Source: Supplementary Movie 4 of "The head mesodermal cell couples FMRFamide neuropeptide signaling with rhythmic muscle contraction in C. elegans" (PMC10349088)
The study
The authors examine the defecation motor program, a behaviour repeated about every 50 s, and ask which cells and signals control one of its steps, a contraction of the neck muscles called aBoc. Cells of interest are the intestine, the motor neuron AVL and the head mesodermal cell (hmc), an H-shaped cell in the neck with processes along the dorsal and ventral sides.

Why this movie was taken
It tests how hmc activity relates to neck muscle contraction, using a day 1 adult unc-54 mutant; unc-54 encodes a myosin heavy chain needed for body wall muscle contraction. The worm is unparalysed, on agarose with bacteria under a cover slide. Green is calcium sensor, brighter when calcium rises: GCaMP3 in the intestine, GCaMP6 in AVL and hmc, so colour does not separate the cells. Single view of the neck region, 20x objective, one defecation cycle. The methods give 4 frames per second for recording; playback rate is not stated, and no clock or scale bar is visible. The authors score aBoc from movement of the terminal pharyngeal bulb towards the anterior intestine.

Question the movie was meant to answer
When neck muscle contraction is impaired, does calcium change in the intestine, AVL and hmc during a cycle, when and where, and is there any accompanying tissue movement?

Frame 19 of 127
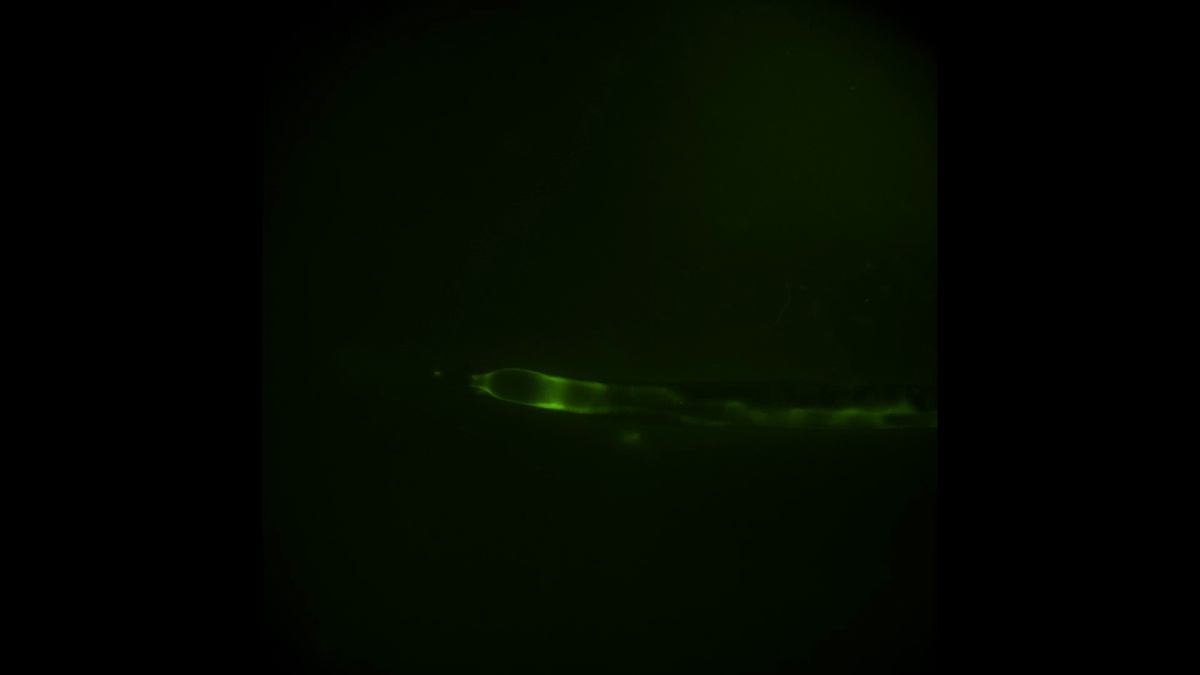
The intestine paces the defecation motor program: in other work, calcium rises in its cells about every 50 s, beginning posteriorly and travelling toward the head. The intestine then secretes the peptide NLP-40, which excites AVL. Neck muscles normally contract a few seconds after the posterior body wall, pulling the terminal pharyngeal bulb back against the anterior intestine and moving gut contents. The hmc lies along these muscles and is known to share gap junctions with them, so it could relay the signal. Here the unc-54 mutation removes the main body wall myosin and weakens the muscle. An hmc rise that persists would therefore not need strong contraction, and a missing tissue movement would reflect failed force rather than a failed signal.

At this moment the system is probably between calcium peaks, though one frame cannot establish a baseline. The long, irregular labelled tissue is most likely intestine at resting sensor brightness. The brightest walls flank a dark oval, either an unlabelled pharyngeal bulb or a swollen gut lumen, and I cannot yet tell which. Neither hmc's H-shape nor AVL stands out; the faint patch beside the tube could be a cell body. Without a clear bulb landmark, body orientation also remains provisional.

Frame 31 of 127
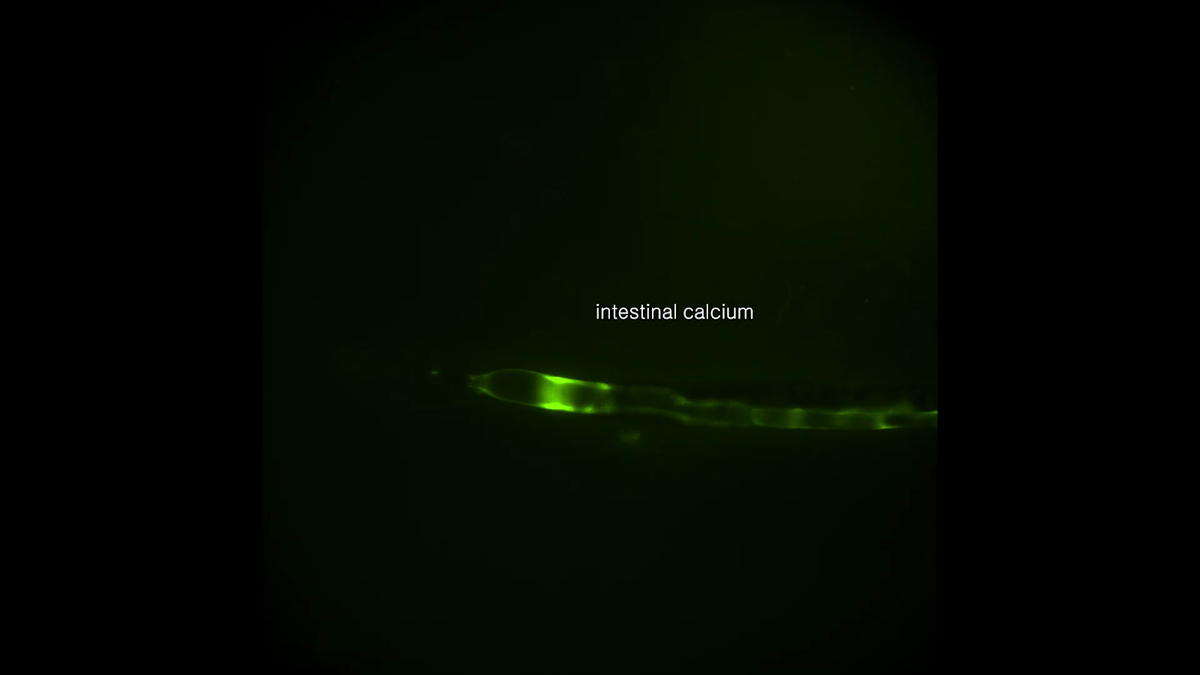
The intestine has begun its calcium rise, so the pacemaker runs even though body wall muscle lacks its main myosin. The caption confirms the tissue, and GCaMP3 shows little change at first, then climbs steeply in the gut walls just behind the dark oval. These cells gain nearly half their resting brightness before most distant gut cells change by a tenth; the distant cells then join, with transverse bright bars that probably mark boundaries between cell rings. The lead holds relative to each region's own resting signal, so uneven sensor brightness alone does not explain it. In other work IP3 receptors drive the oscillation and the wave travels from posterior to anterior (PMC9120479, PMC9374441). That order is not seen here, although the most posterior gut may lie outside the view.

The oval's thin wall runs into this intestinal wall, so I now favour a gut lumen over the pharyngeal bulb, with the head probably beyond its tapered end. The isolated spot there, possibly AVL, stays dim and no hmc rise is evident; NLP-40 release may be starting but is not visible. The spot and the oval's tip creep slightly away from the gut while distant gut shifts slightly the opposite way, so the tissue between them lengthens a little. A weak posterior contraction could do this, but the tail is not shown.

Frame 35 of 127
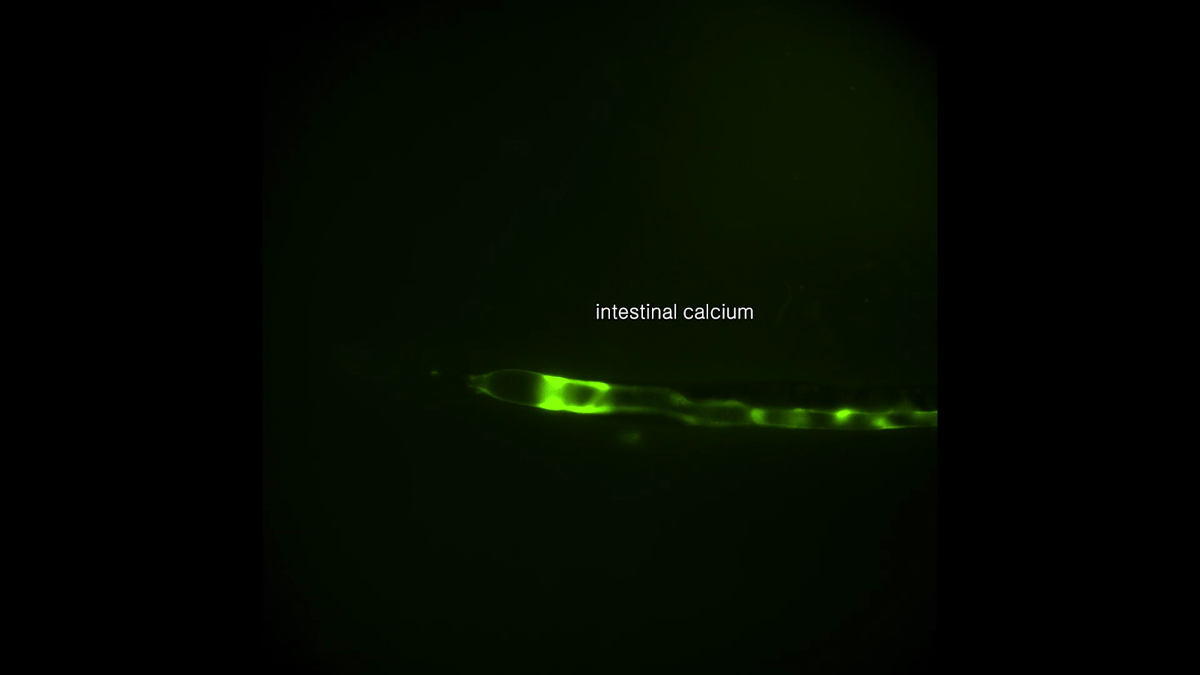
The intestine is still on the steep part of its calcium rise, and more of its cells are now involved. GCaMP3 first climbs in the wall bordering the dark oval, then rises sharply across the adjoining wall up to an abrupt edge, probably a cell boundary. Distant gut cells jump at nearly the same time. The stretch between stays dim in absolute terms, yet it too rises clearly above its resting level, in step with part of the distant gut. Such fast, near-joint recruitment fits store release coordinated through gap junctions. The dim stretch therefore probably holds little sensor, or is out of the sharpest focus, rather than blocking the signal.

Near the oval, the bright zone expands away from the tapered end. If that end faces the head, this runs against the usual wave, so either this worm's anterior gut fires in an unusual local order or my provisional orientation is wrong.

The isolated spot stays dim and hmc remains undetected, so this precedes any visible downstream response. The gut near the oval holds its position, with no sign of a neck pull.

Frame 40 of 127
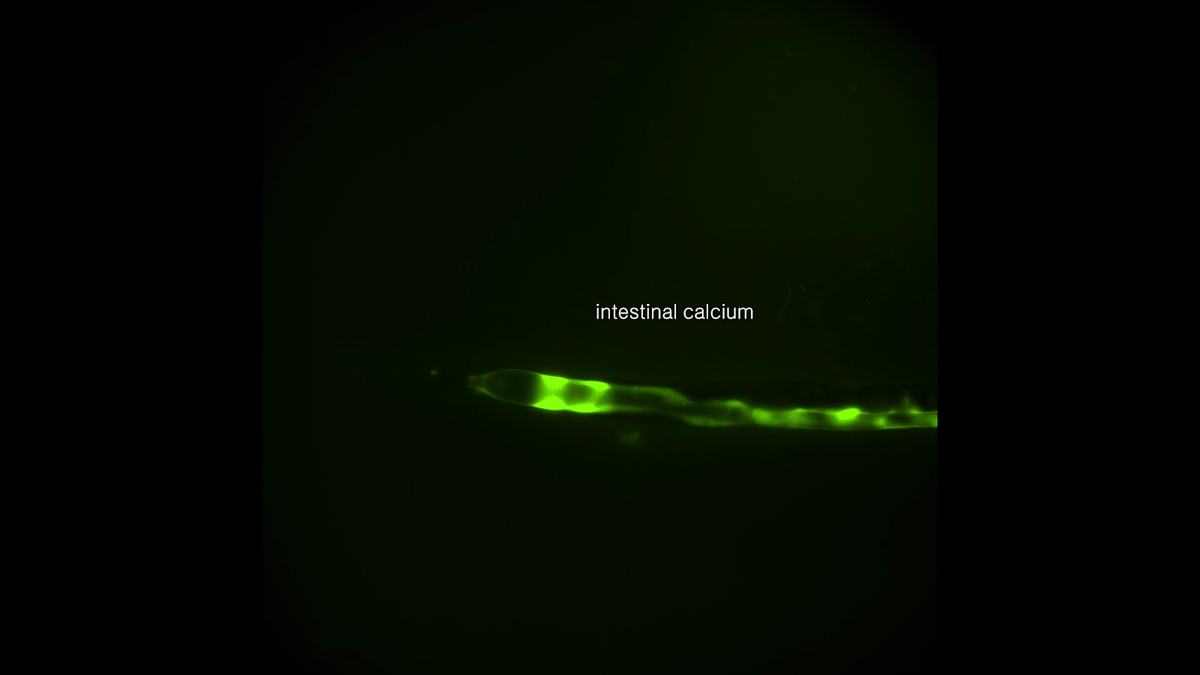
The calcium rise is now close to its height in the gut beside the oval and still strong farther back. GCaMP3 keeps climbing steadily along both walls of the dim stretch between the two bright regions, and the distant gut cells brighten more, spreading from separate bright patches toward an even band. The dim stretch remains below its neighbours throughout, so low sensor expression is still likely, but weaker calcium release would look the same.

The brightest cells beside the oval change little, and the ring's inner tissue has stopped rising, so release there is probably already matched by pumping; part of the walls is saturated and could hide a small change. Their bright edge shifts only slightly toward the oval. That would suit a headward wave, but it is too small to settle direction.

The isolated spot toward the tapered end and the faint patch beside the gut stay unchanged in brightness, and no hmc signal appears. The intestine is therefore active ahead of any visible AVL or hmc response, with no clear neck pull.

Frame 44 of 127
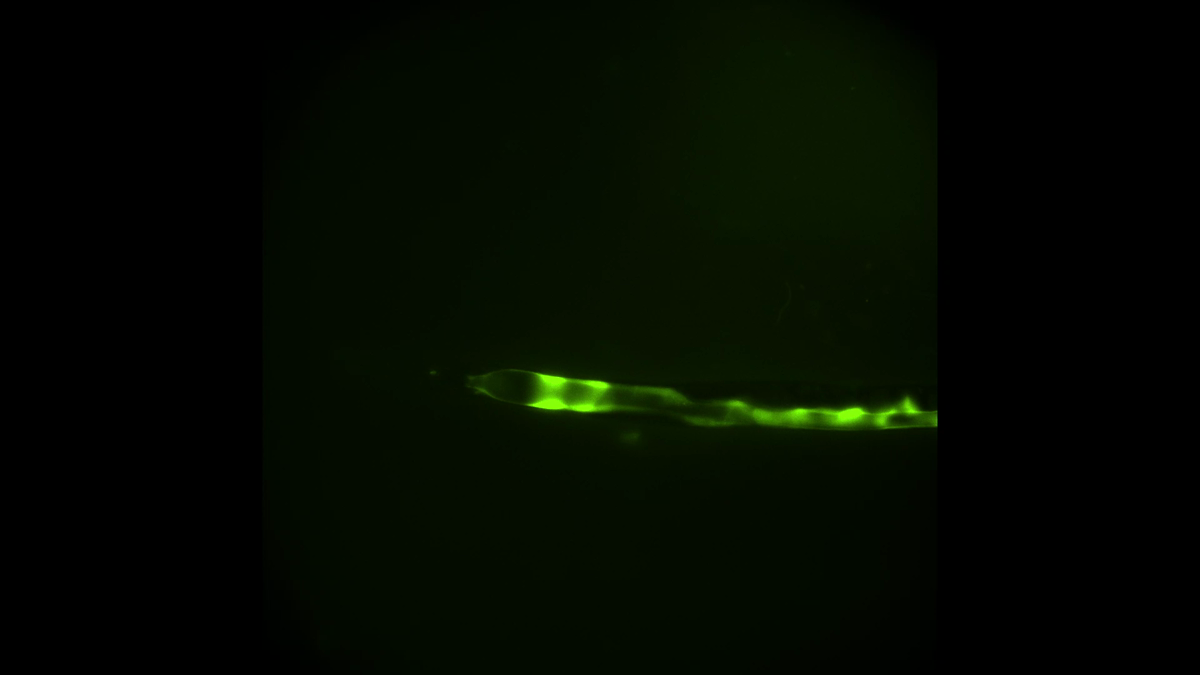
The intestine's calcium has passed its peak beside the dark oval while a more distant part is still climbing. The ring behind the oval stays strongly lit, but its tissue already dims by about a tenth, which suggests that calcium pumping now slightly exceeds store release; saturation of its brightest walls hides part of this fall. Farther along, GCaMP3 rises quickly in a small pointed part of the gut wall, and the brightest distant patch spreads along its wall. The steepness of this rise, with the neighbouring gut holding its outline, favours late recruitment of these cells over a focus shift. The bright edge near the oval creeps barely farther, again too little to set the wave's direction.

The formerly dim stretch holds its moderate level. The isolated spot and the faint patch beside the gut keep their brightness, and no hmc signal appears. NLP-40 may already be acting on AVL, but no downstream calcium response or neck pull is visible. The caption's disappearance does not mean intestinal calcium has ended.

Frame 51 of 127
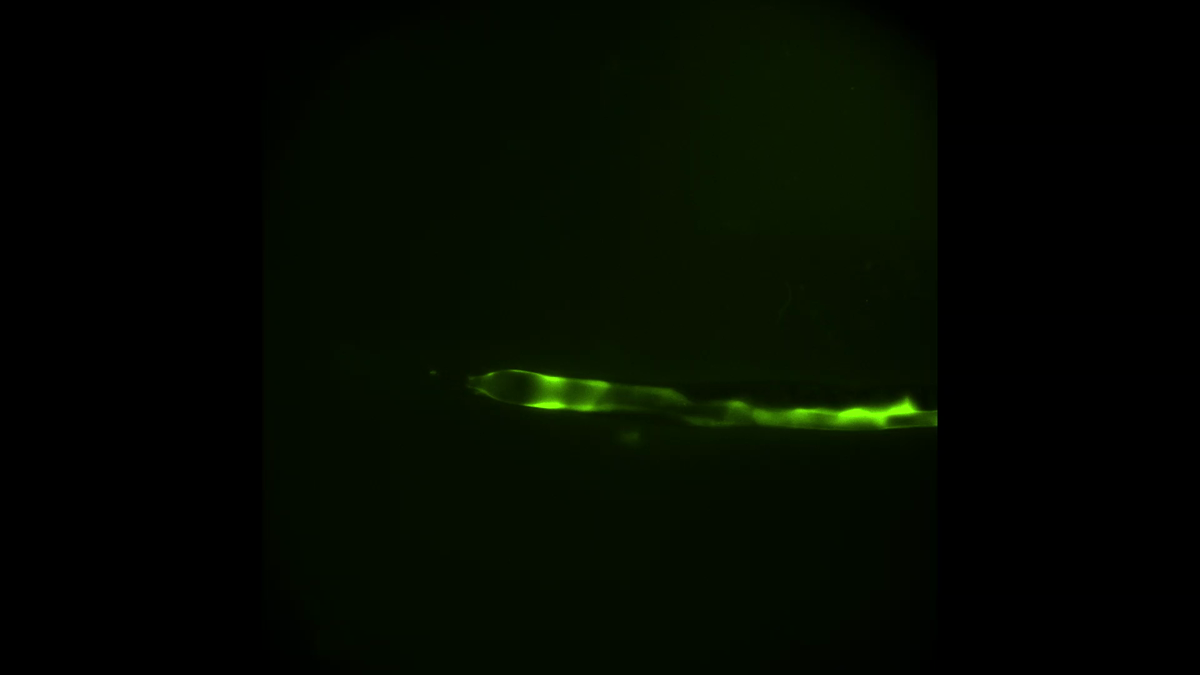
The intestine's calcium rise has now split into different phases along its length. In the ring of cells behind the dark oval, GCaMP3 fades steadily, so pumping calcium back into stores probably now exceeds release. This is unlikely to be a simple loss of focus or bleaching, because other gut cells brighten meanwhile. In distant gut, the pointed wall and its neighbouring bright patch strengthen early in the interval and merge into a nearly continuous band, then stop rising; the tissue just in front of them begins to fade.

The thin wall of the oval brightens throughout, and by the end it is the one visible part of the gut still clearly climbing. If the tapered end faces the head, this late rise in the foremost cells fits a headward wave, but the late distant rise does not. One simple sweep therefore cannot explain the pattern, and orientation stays unproven.

The isolated spot, possibly AVL, and the faint patch beside the gut hold steady, and no H-shaped hmc signal appears. The gut stays in place, with no neck pull visible even as its first cells recover.

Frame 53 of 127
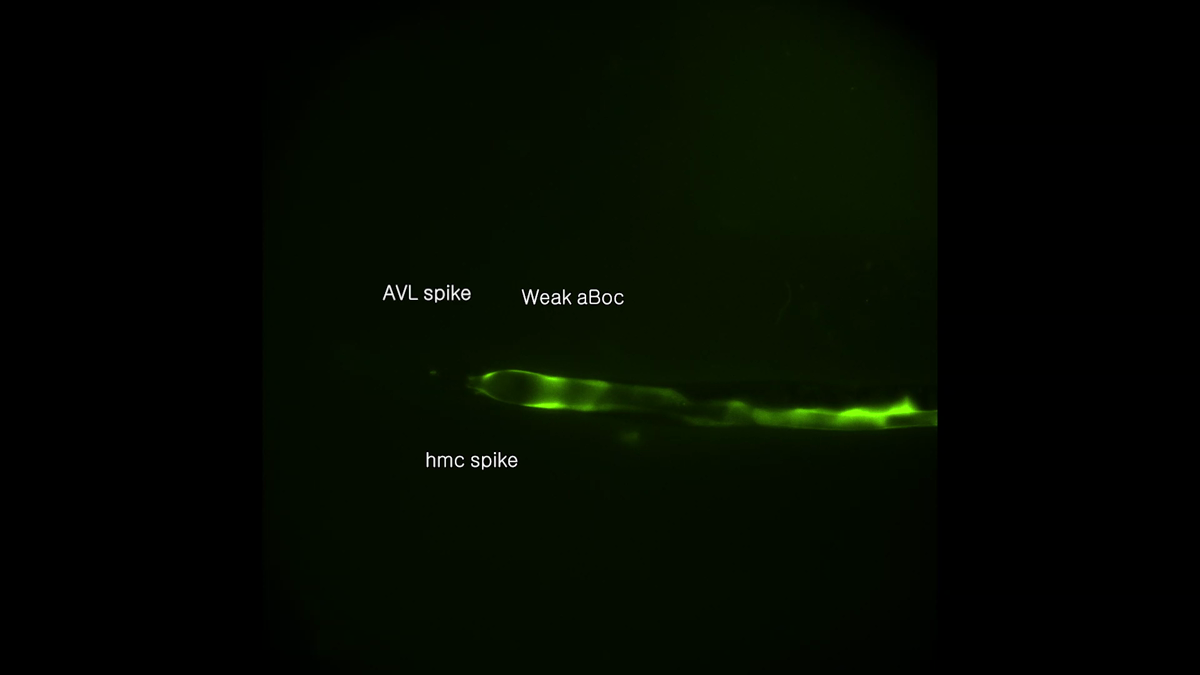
The calcium rise is reaching the foremost intestinal cells as the authors mark an AVL spike, an hmc spike and weak aBoc. GCaMP3 strengthens in the oval's wall, most sharply near its tapered end, while the ring behind fades further. The AVL caption lies near the isolated spot ahead of the gut, supporting its identity as AVL and a head beyond the tapered end. My doubt about orientation now eases: the late front rise fits a headward wave locally, though the late distant rise still departs from a simple sweep.

The order fits the known pathway, in which intestinal NLP-40 excites AVL (PMC9120479). Yet the head cells have not responded: the spot keeps its resting brightness, no H-shaped hmc is distinguishable, and neither spot nor gut tip shifts measurably. The captions therefore announce the events rather than time them. Because they appear together, they cannot show whether AVL precedes hmc, or whether either drives contraction.

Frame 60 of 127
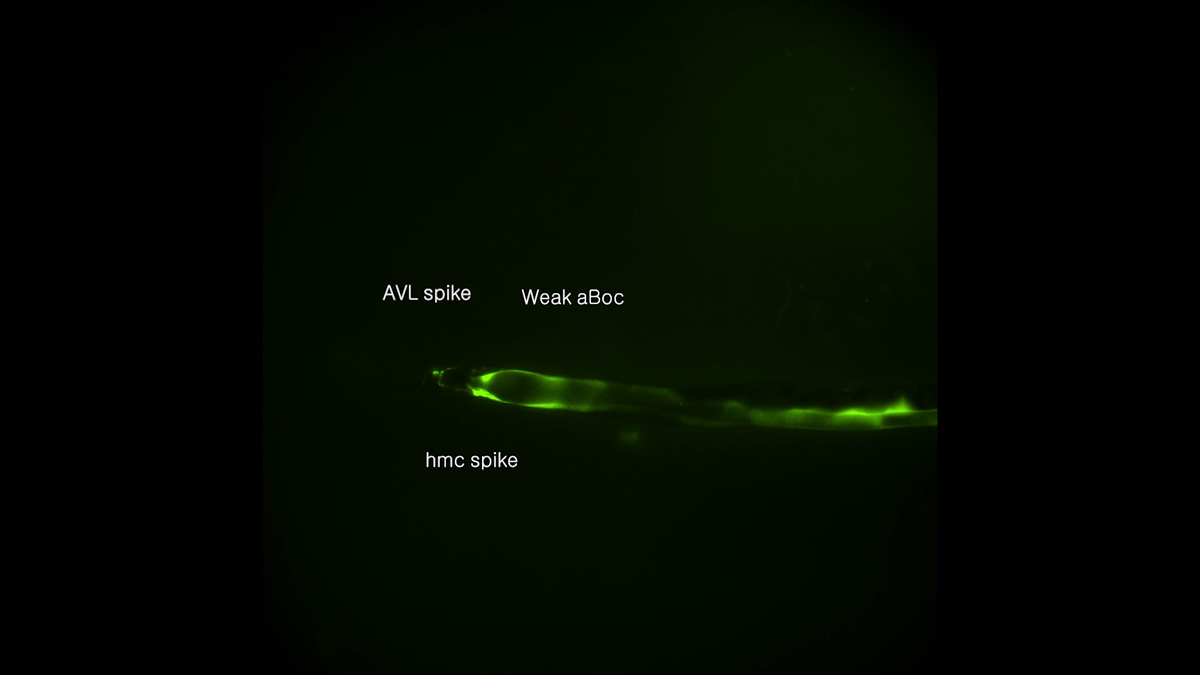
The head pathway has fired, AVL first and hmc in the next image, while the intestine behind its front is already recovering. GCaMP3 fades in the ring behind the oval and in distant gut cells, yet builds at the oval's tapered end. After several unchanged images, the AVL spot roughly doubles in brightness and a thin process lights ahead of it, probably the neuron's own axon, with faint strands around the dark gap. The site of the lower patch has barely changed. In the following image GCaMP6 flares there, and the strands around the gap sharpen. The patch is probably the hmc body, judging by the nearby caption and its place across the pharynx from AVL; the strands may be hmc or AVL processes bordering the unlabelled terminal bulb.

This abrupt response contrasts with the gut's slower rise and fits excitation triggered by NLP-40. The lead of one image, about a quarter of a second if images keep the recorded rate, suits AVL acting upstream of hmc, but order alone does not prove it. The spike comes before any strong contraction: AVL has only begun to drift back and the gut's front barely moves. Distant gut shifts slightly headward, perhaps as posterior tension relaxes.

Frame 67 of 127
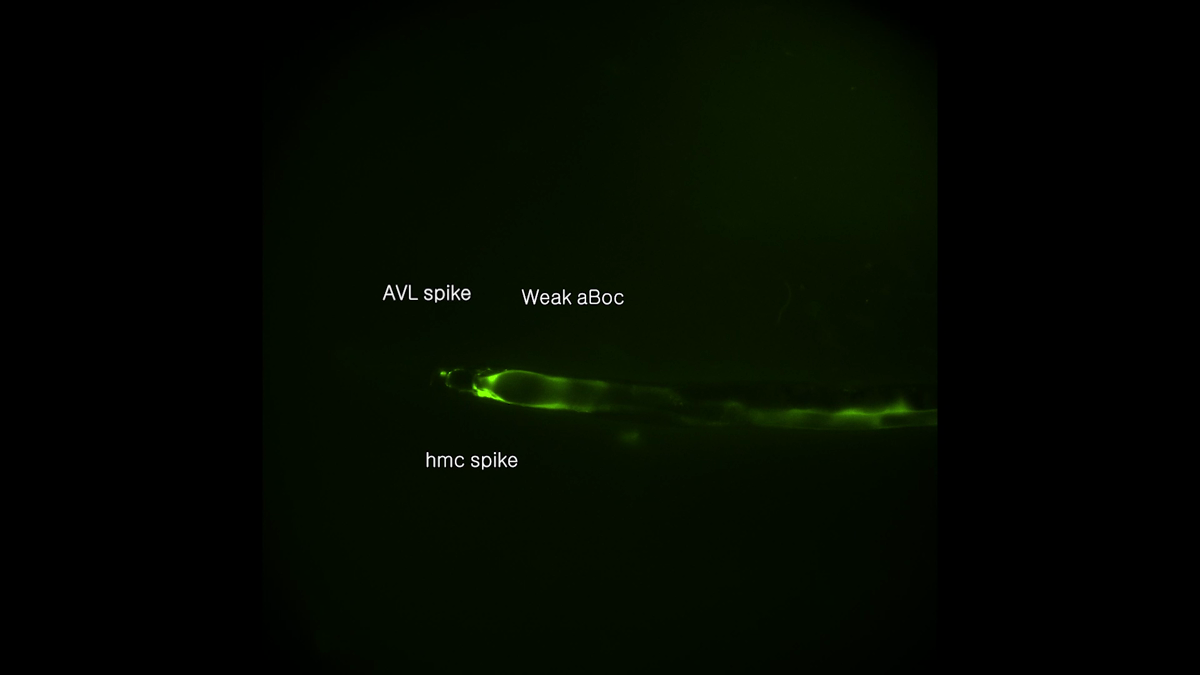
The head burst now gives way to a backward pull in the neck, while the intestine keeps recovering. The AVL spot and the strands around the dark gap move toward the gut over several images, AVL by roughly a quarter of the gap's length, and the gut's tapered tip shifts back by less. The faint patch beside the gut does not move, and distant gut edges very slightly headward, the opposite way, so a slide of the whole worm cannot explain it. This fits the marked weak aBoc: excitation probably reaches the neck muscles, but without their main myosin they generate limited force. The unlabelled pharyngeal bulb is not directly visible, so its movement is inferred.

The probable hmc patch stays bright, and largely saturated, as the displacement develops. AVL holds close to its peak, and the strands around the gap brighten slightly. Only the thin process ahead of AVL weakens. Distant gut cells lose GCaMP3 signal steadily, most clearly along their broad bright band, consistent with calcium pumping outpacing release. The foremost gut crests and starts to dim but remains bright, although nearby hmc signal may overlap it.

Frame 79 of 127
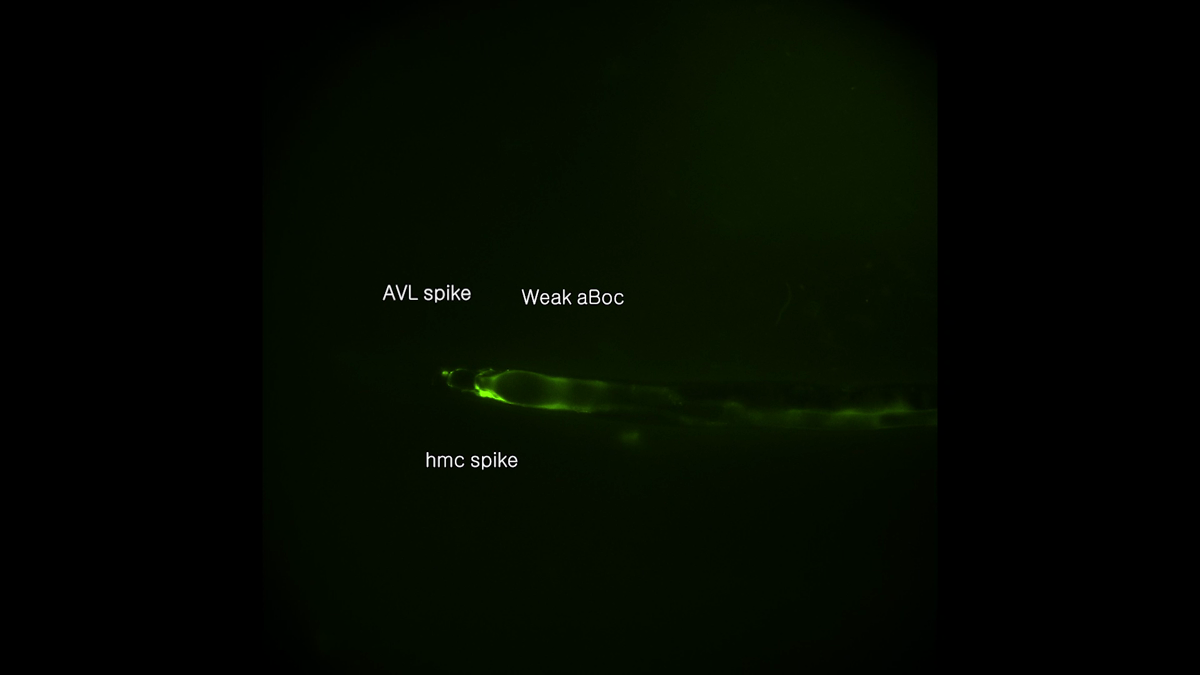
The neck finishes its weak pull early in this interval and then holds it, while the intestine recovers along its whole visible length, including the foremost cells that peaked last. AVL moves a little farther toward the gut and stops, staying in the pulled position to the end instead of springing back. GCaMP3 falls smoothly in distant gut, faster at first and then more slowly, as expected when release has stopped and pumps return calcium to stores. The oval's walls also fade, most clearly near the front. The gut keeps its outline throughout, so loss of focus is an unlikely cause.

The hmc patch stays bright, and fine strands around the dark gap remain visible, which separates its signal from the fading gut beside it. Its core is saturated, so a modest fall could be hidden. The AVL spot is still lit and compact but has begun to dim gradually. Calcium in both is probably still raised, though slow GCaMP6 decay could prolong the glow.

The held displacement means that the neck muscle is probably still under tension while hmc is active. Coinciding signals cannot show that hmc maintains it.

